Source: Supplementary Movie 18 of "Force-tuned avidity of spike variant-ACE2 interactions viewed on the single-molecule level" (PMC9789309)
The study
The authors film purified Spike trimers with high-speed atomic force microscopy (AFM), measure Spike-ACE2 binding forces on living cells, and run molecular dynamics simulations, comparing the Wuhan-1 reference strain with mutants and variants.

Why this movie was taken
It belongs to a set (Movies 14-19) of Delta and Omicron (B.1.1.529) Spike trimers, used to measure movement of the three receptor-binding domains (RBDs). From its place in the set this is probably Omicron, but the caption does not say. The protein lies on mica in buffer, apparently without ACE2. There is no fluorescent label; in AFM, brightness normally shows height. Left: the recording. Right: the same recording with coloured tracks. The authors tracked RBDs, stalk and central domain by hand; no colour key is given, so which track is which is unsure. The clock runs from 0 to 13.874 s over 39 frames (about 0.37 s apart if evenly spaced). Scale bar 20 nm.

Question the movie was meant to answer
How, and how far, do the parts of this Spike trimer move over time?

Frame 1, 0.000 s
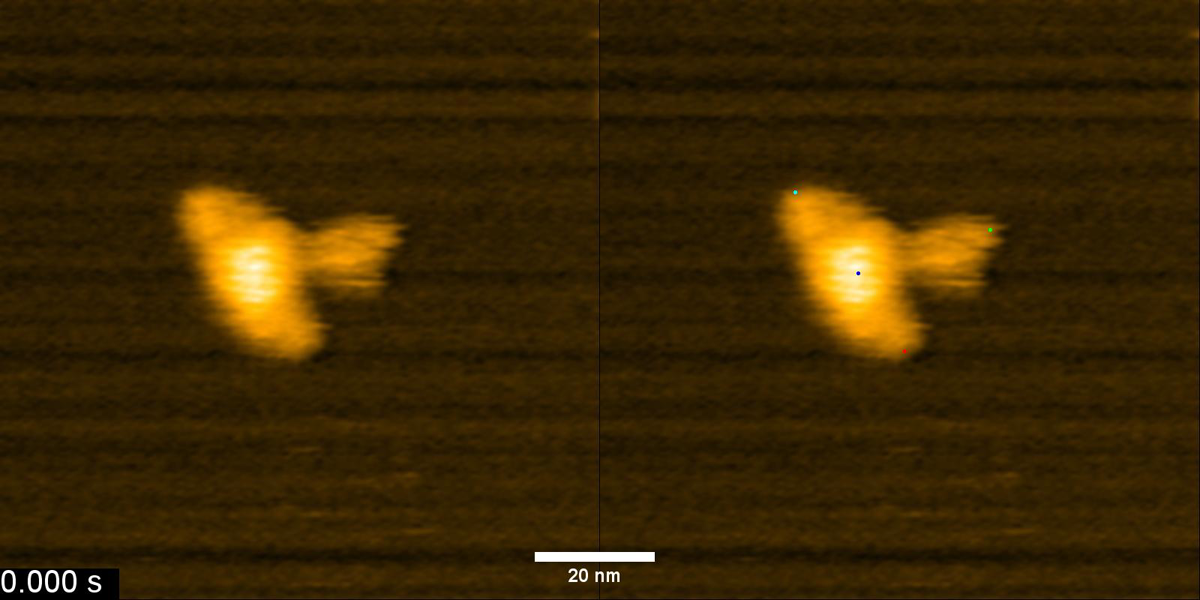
A single Spike trimer lies on mica, free to flex but apparently with no ACE2 to bind. Each of its three protomers has an S1 part, which carries an RBD, and an S2 part that builds the central core and stalk used for membrane fusion. Known structures show each RBD hinging between a "down" position, which hides most of the ACE2-binding surface, and an "up" position that exposes it, so RBD mobility affects how readily Spike can engage its receptor. The movie asks how far these parts move over seconds, driven by thermal motion and limited by adhesion to the mica.

The trimer starts in an open, splayed state. Its tallest mass, presumably the central domain, sits between two broad lobes that together span about 35 nm, while a thinner, lower arm leaves through a narrow neck and ends about 24 nm from the centre. The four tracked points mark the core and these three ends. In closely related AFM work, trimers were chosen with the stalk pointing up and three RBDs touching the mica, each RBD tracked at its farthest point (PMC13528683). By that scheme all three ends are probably RBD-bearing S1 arms, although nothing here labels them. The arm's ragged edge suggests it is loosely held and already moving faster than one frame, whereas the smoother lobes are probably better anchored.

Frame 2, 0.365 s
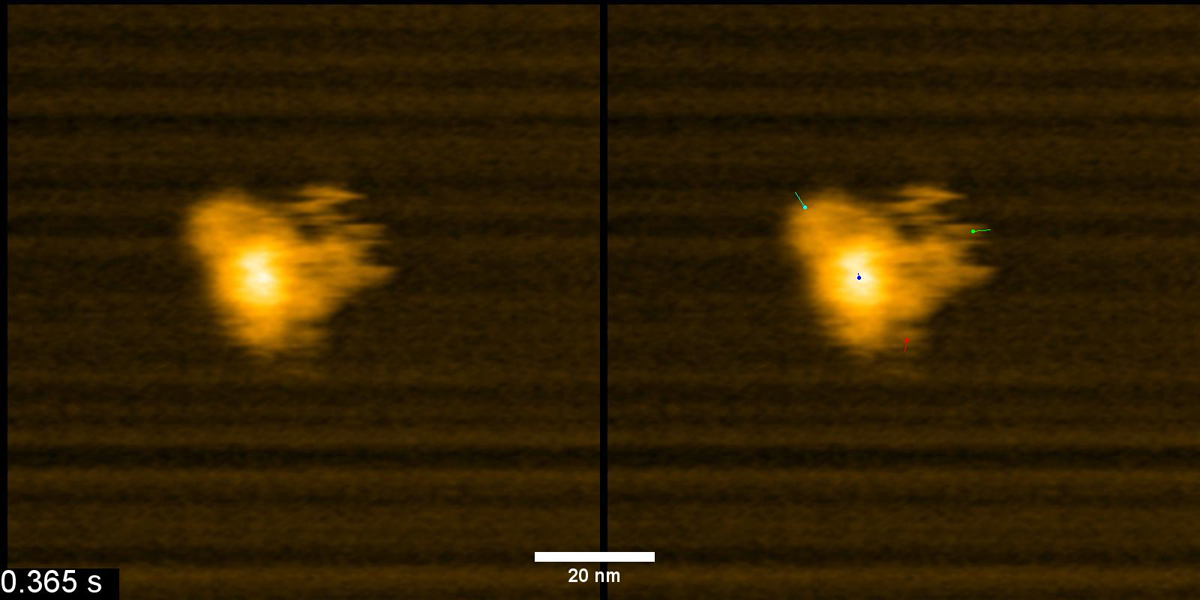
The trimer's outer parts rearrange within about a third of a second while its core stays in place, as expected if flexible domains swing around a stiffer S2 centre. The tracked central point moves less than 1 nm, against about 3 nm for the upper lobe's end and the side arm, and nearly 2 nm for the lower lobe. The arm loses its neat neck and breaks into separate streaks fanning toward the upper lobe, while material fills the notch beside the lower lobe. The protein has probably not fragmented: the arm is likely changing position between scan lines, so its 3 nm track understates its motion.

The lower lobe also turns narrow and ragged, so my earlier view that both lobes were well anchored now holds only for the upper one. It may have partly lifted off the mica or swung toward the arm. Thermal motion could explain this, but the scanning tip may also push loosely held domains. Independent motion of separate ends fits three S1 arms hinged around one centre.

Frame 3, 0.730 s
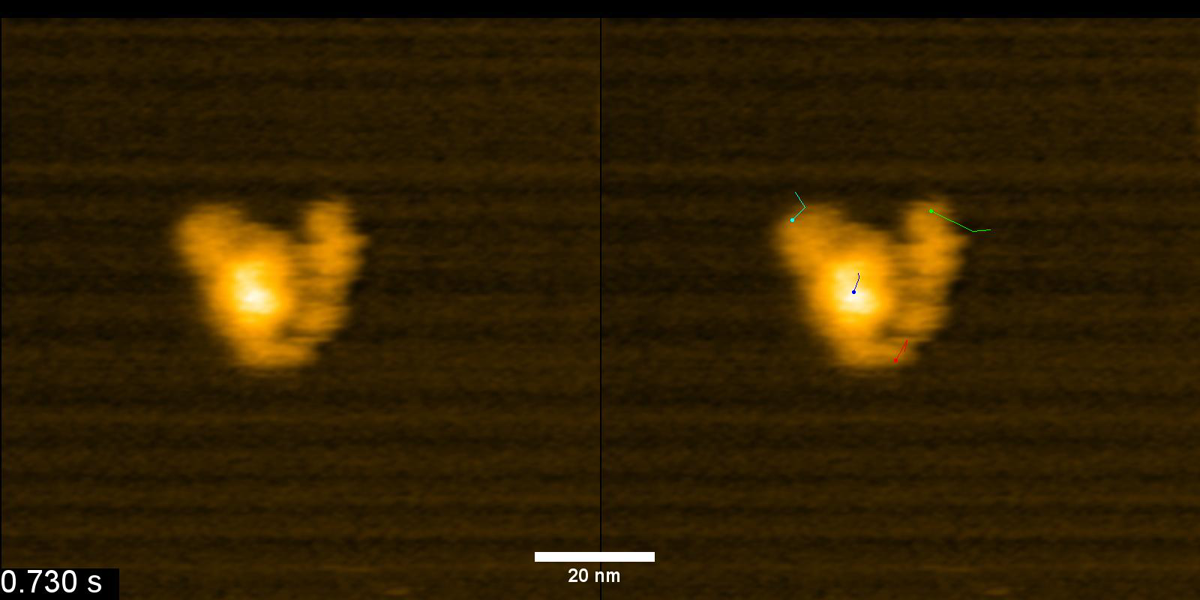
The side arm swings and settles, while the rest of the trimer keeps its arrangement. Relative to the core, the arm's tracked end moves about 8 nm toward the upper lobe, but its distance from the core falls only from about 20 to 19 nm, so it mostly pivots, by roughly 25 degrees. The lobe ends shift just over 1 nm relative to the core. The core's own 2.6 nm track matches a shift of the whole image, so it is probably not real motion.

The streaks gather into one continuous body about 23 nm long, lying beside the core and joined to it by a lower bridge. This supports a mobile arm rather than a fragmented protein; it has probably found a new contact with the mica. That length exceeds a lone RBD (about 5 nm), even allowing for tip broadening, so the body is probably a larger S1 portion with the RBD near its end, or an arm blurred along its path. It does not require the stalk: in related AFM work RBD ends reached 10 to 40 nm from the trimer's centre on mica (PMC13528683).

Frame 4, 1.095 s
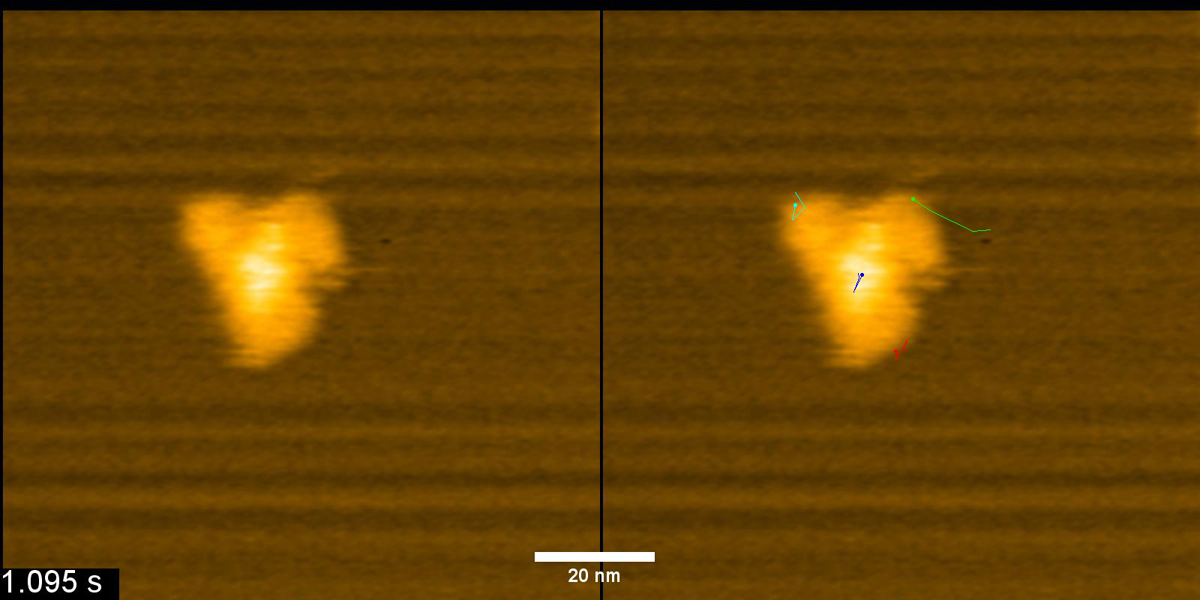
The trimer becomes more compact as its mobile arm folds in against the core. The arm's tracked end moves about 4.5 nm relative to the core, mostly inward, cutting its distance from 19 to about 15 nm. Unlike the earlier pivot, this is a retraction. The cleft between arm and core fills in, and the arm shortens to a broad lobe, leaving three lobes around the centre. It has probably gained contacts with the core, though streaks along its lower flank suggest that part is still moving.

The other two lobes shift about 1 and 2 nm relative to the core. The highest region extends toward the arm, so part of the core's 3 nm track may reflect the arm overlapping it; the rest is image shift. Contrast was rescaled, so heights cannot be compared.

The 23 nm body was therefore not of fixed length, as expected if it was S1 domains strung out on flexible linkers or blurred by motion. This compaction alone does not show an RBD going "down".

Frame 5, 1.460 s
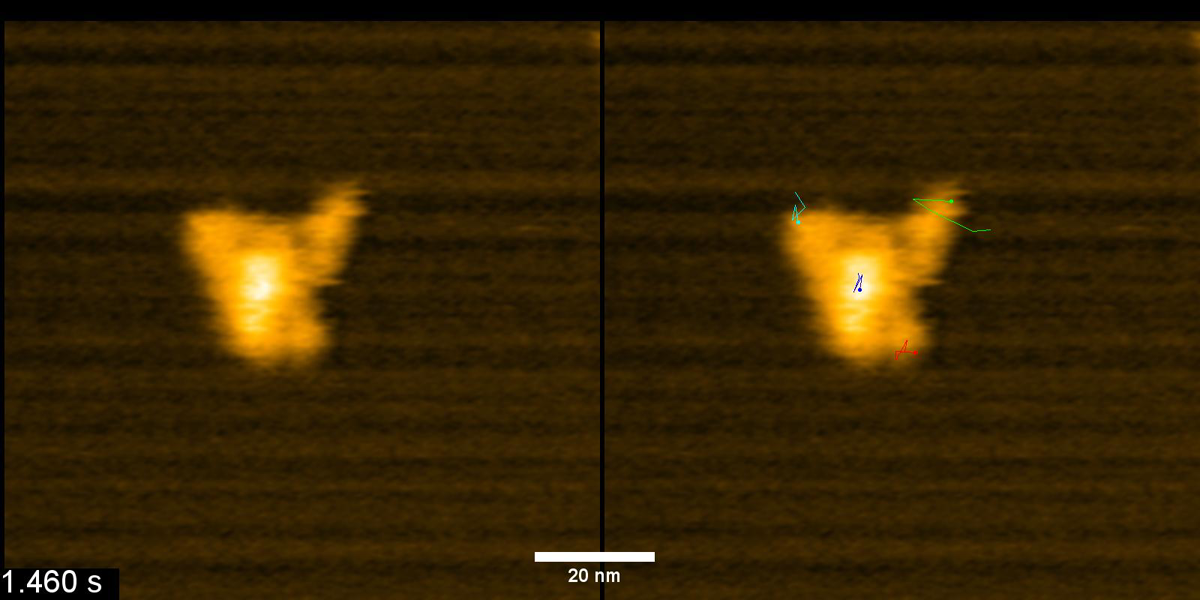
The trimer opens again as its mobile arm swings back out from the core, undoing the compaction within one frame. Relative to the core, the arm's tracked end moves about 7 nm, mostly outward, taking its distance from 15 to about 21 nm. The arm is slender again, about 17 nm long, with a shallow dip between it and the core but a connection still in place. Any contacts that held it folded were therefore weak and brief. Its streaked tip suggests it is still moving while the tip scans it.

The lower lobe also rearranges: it broadens toward the arm side, and its tracked end pivots roughly 4 nm around the core at nearly constant distance. The upper lobe shifts only about 1 nm. The tallest region no longer extends toward the arm, which supports the earlier idea that the folded arm overlapped the core.

Such reversibility fits thermal flexing of an RBD-bearing S1 arm on mica, though tip pushing remains possible.

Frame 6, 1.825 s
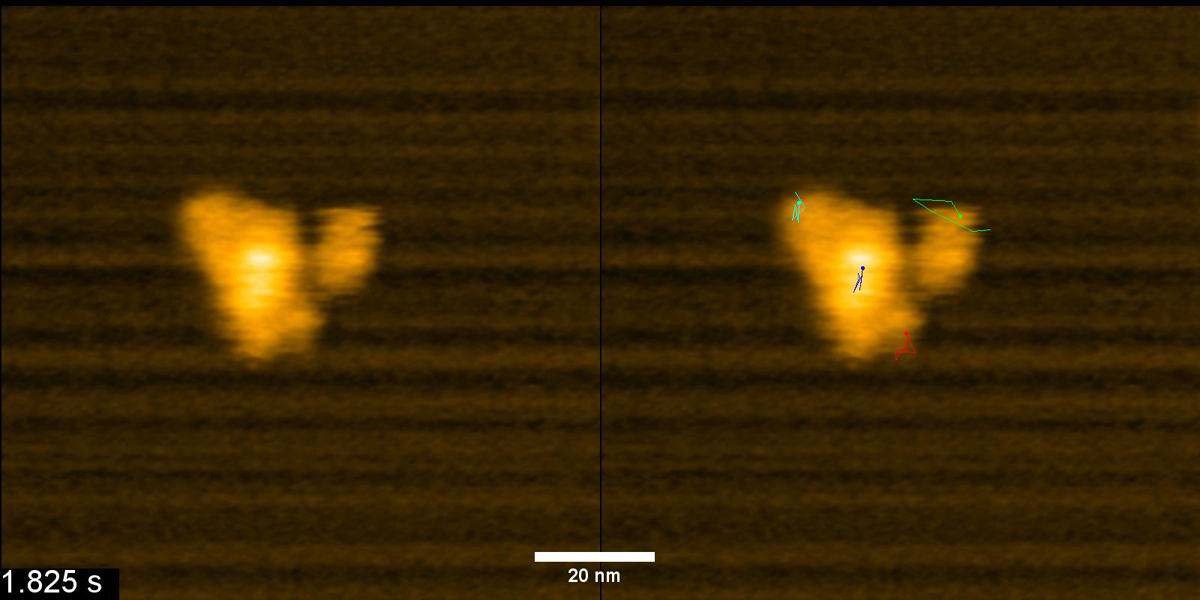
The mobile arm draws away from the trimer's side and becomes a compact body, held to the core by only a low, thin bridge. A cleft now runs between them where there was a shallow dip, and the arm, slender before, is about 11 nm wide and 14 nm long. Relative to the core, its tracked end moves about 6 nm, swinging roughly 15 degrees back from the upper lobe while its distance falls from 21 to about 18.5 nm. The arm thus pivots and shortens together.

A globular portion on a flexible linker would explain this: the linker, slack or moving, barely registers under the tip. This fits an S1 arm ending in an RBD. Loss of S1 from the trimer is less likely while the bridge persists. The streaked outer end suggests continued motion.

The lower lobe's end shifts about 2 nm toward its earlier position, while the upper lobe stays within 0.5 nm of its place relative to the core. The core's 3.5 nm track is again mostly image shift.

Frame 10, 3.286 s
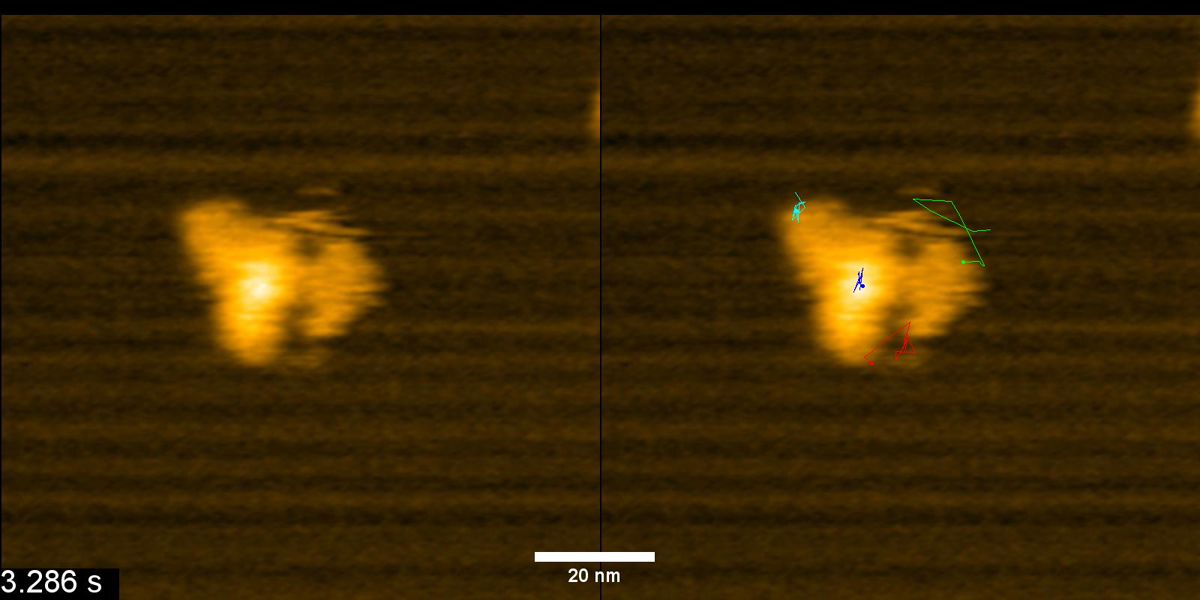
The mobile arm first swings and settles, then becomes restless along with the neighbouring side of the lower lobe. Within one frame its tracked end moves about 7 nm relative to the core, away from the upper lobe, and a clear bridge rejoins the two, so the earlier cleft was not loss of S1. The arm keeps this outward pose until about 2.6 s, then breaks into streaks. By 3.286 s it is a broad, ragged crescent, touching the core midway and streaking toward the upper lobe, with its tracked end about 17.5 nm from the core.

The lower lobe loses its bulge on the arm side, and its tracked end pivots about 6 nm around the core. That bulge may have swung into the crescent, so arm and lobe can no longer be cleanly separated, and the track may have switched features. The upper lobe's end shifts under 2 nm. This pause, then renewed motion, suggests weak mica contacts forming and breaking thermally, though the tip may contribute.

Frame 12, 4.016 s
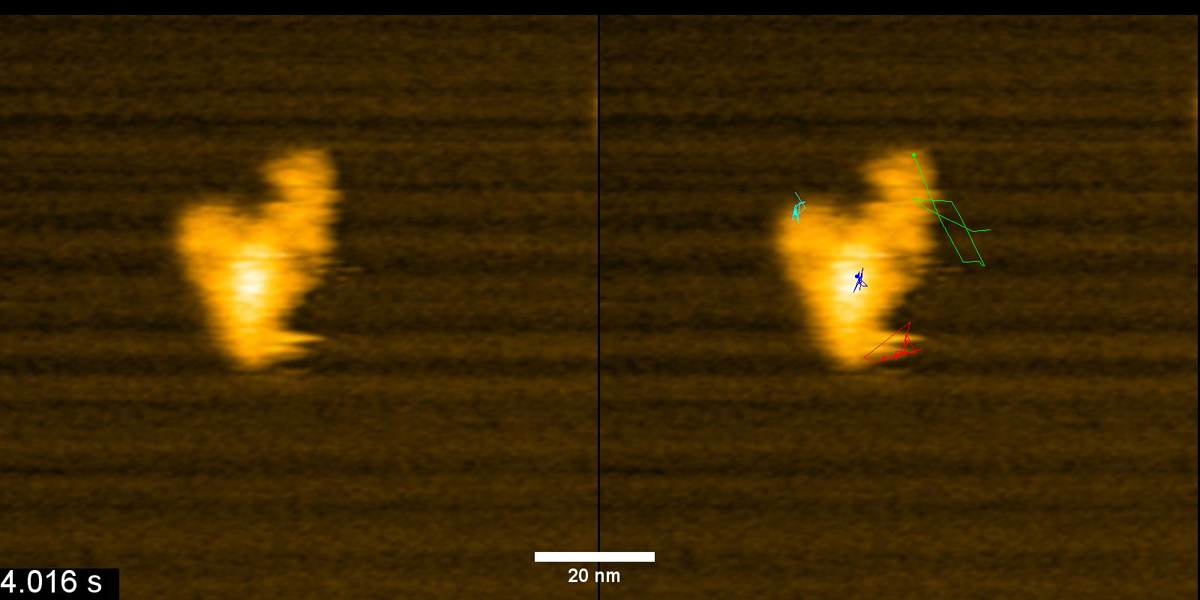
The mobile arm sweeps around the core toward the upper lobe, then stretches out. In two similar steps, its tracked end moves about 9 nm per frame relative to the core and turns some 50 degrees in total. The first step is mainly a pivot, leaving the arm folded into a short lobe about 16.5 nm from the core. The second adds extension, to about 22 nm, close to its starting reach. The extended arm has a knob about 11 nm wide beyond a slight narrowing, suggesting globular parts joined flexibly, as expected of an RBD at the end of an S1 arm.

As the arm leaves, the crescent resolves: a separate knob reappears beside the lower lobe, then dissolves into streaks. The crescent therefore probably combined the arm with this loose part, as suspected, rather than being one domain. The core and upper lobe largely hold their arrangement, so motion is concentrated in two weakly held parts. Thermal flexing with brief mica contacts would explain this, perhaps helped by the tip.

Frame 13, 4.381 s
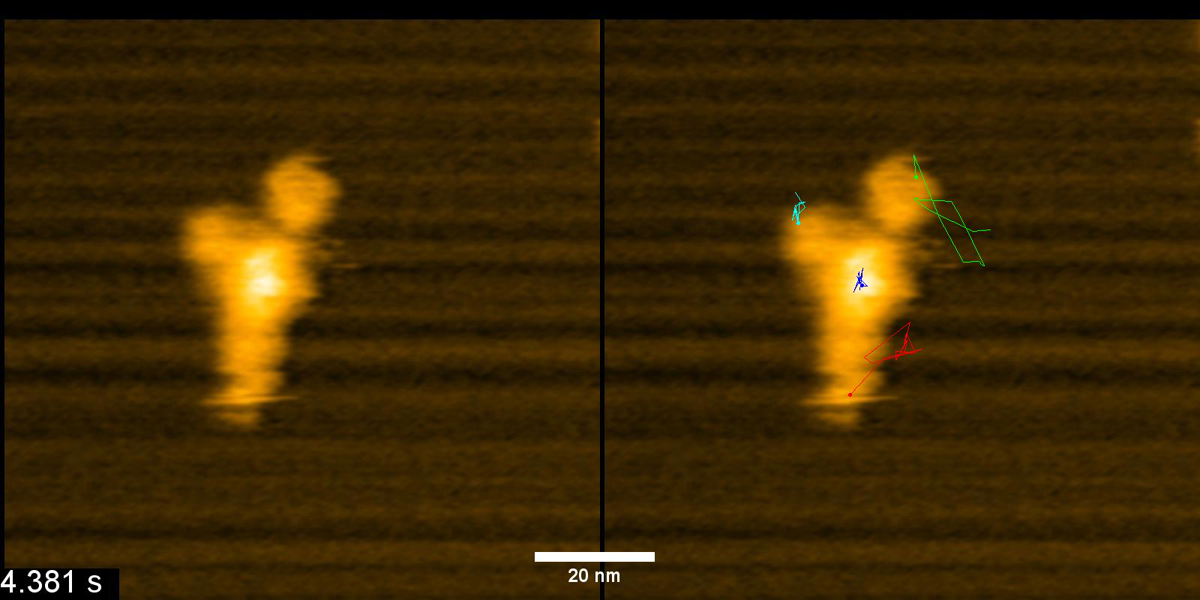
The trimer stretches at its lower end while its mobile arm gathers into a compact globule beside the core. The lower lobe becomes a stem about 11 nm wide, reaching roughly 10 nm farther down. Its loose side part is no longer seen beside it, and that track swings to near the stem's end, now about 19 nm from the core. That part has probably unfolded into line with the lobe, though the tracked feature may have changed. Streaks near the end suggest weak anchoring or tip pushing.

The arm's end retracts by about 2 nm, to some 20 nm from the core, with little turning. Its rounded, 13 nm body joins the core through a pinched neck, again fitting a globular S1 portion on a flexible linker. The upper lobe and core hold their arrangement.

The stem's slender shape alone could suggest the stalk. A third S1 arm stretched out is more likely if, as in related AFM work, the stalk points up from the mica (PMC13528683), and its reach matches that of the mobile arm.

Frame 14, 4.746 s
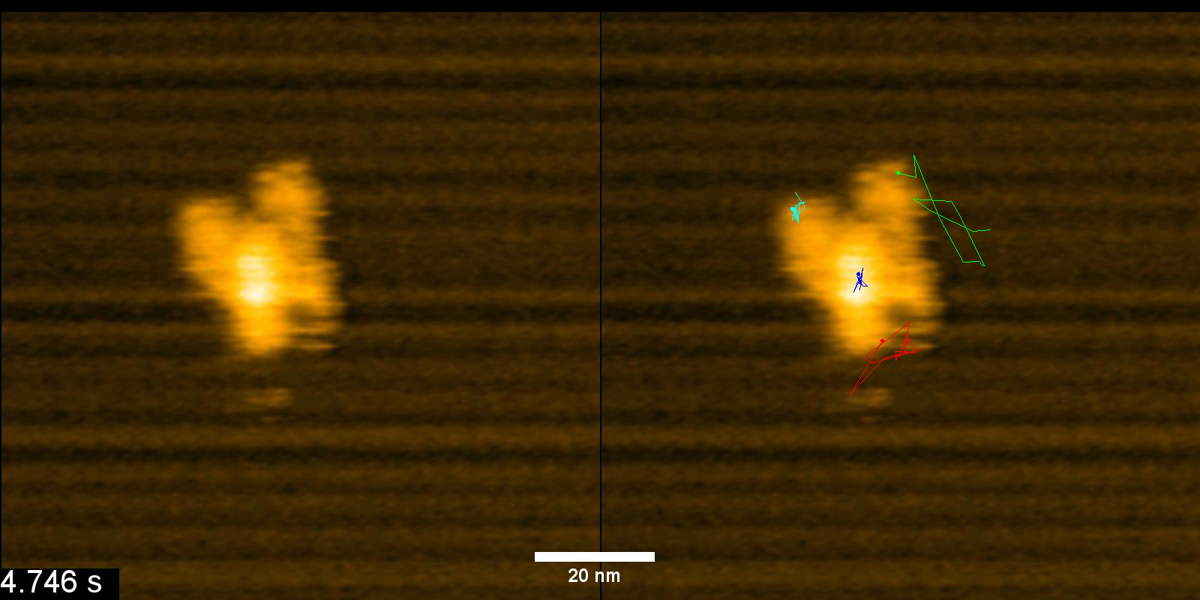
The trimer gives up its stretched pose within one frame: its stem shortens by about 10 nm and a loose part reappears beside the lower lobe, on the arm's side. The lower tracked end moves roughly 10 nm relative to the core, its distance falling from 19 to about 12 nm. The stem therefore probably combined the lower lobe with this loose part, briefly aligned, as a flexible S1 arm could do.

A faint patch remains near the stem's former end, detached from the lobe. A mobile end probably visited that spot for a few scan lines while spending most of its time folded back; a fragment left on the mica is also possible. Streaks through the side part fit such rapid motion, with or without tip pushing.

The mobile arm pivots about 3 nm toward the upper lobe, and a broad, ragged bridge replaces its neck, now continuous with the side part. The core and upper lobe hold their arrangement within 1 nm.

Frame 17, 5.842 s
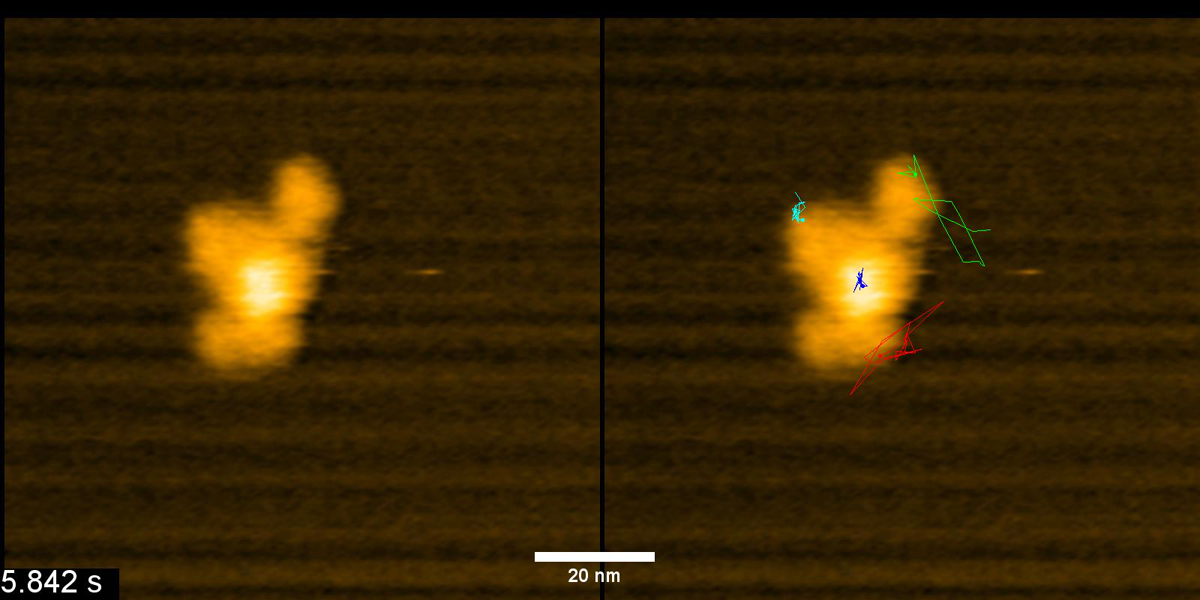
The loose part beside the lower lobe first settles, then breaks free again and probably swings around the trimer's lower end to the opposite side. By 5.111 s it forms a distinct globule about 7 nm wide and 12 nm long beside the core, its tracked end roughly 14.5 nm from the core's. At 5.476 s it dissolves into streaks, and by 5.842 s it is gone from that flank while the lower lobe has become a firm foot about 17 nm wide, extending away from the arm's side. The lower track jumps about 12 nm onto the globule and 12 nm off it again, so this part can move as far in one frame as the arm, unless the tracked feature changed. The part may have joined this foot, or the lobe itself may have spread; the track cannot tell which.

The faint patch at the former stem end is absent at 5.111 s, then a faint streak appears near there as the globule dissolves. This favours brief visits by a mobile end over a stranded fragment.

The arm shifts only about 3 nm and becomes a smooth, roughly 10 nm knob as its ragged bridge narrows, so it is probably better anchored to the mica. The core and the upper lobe's end stay put, so flexing remains local.

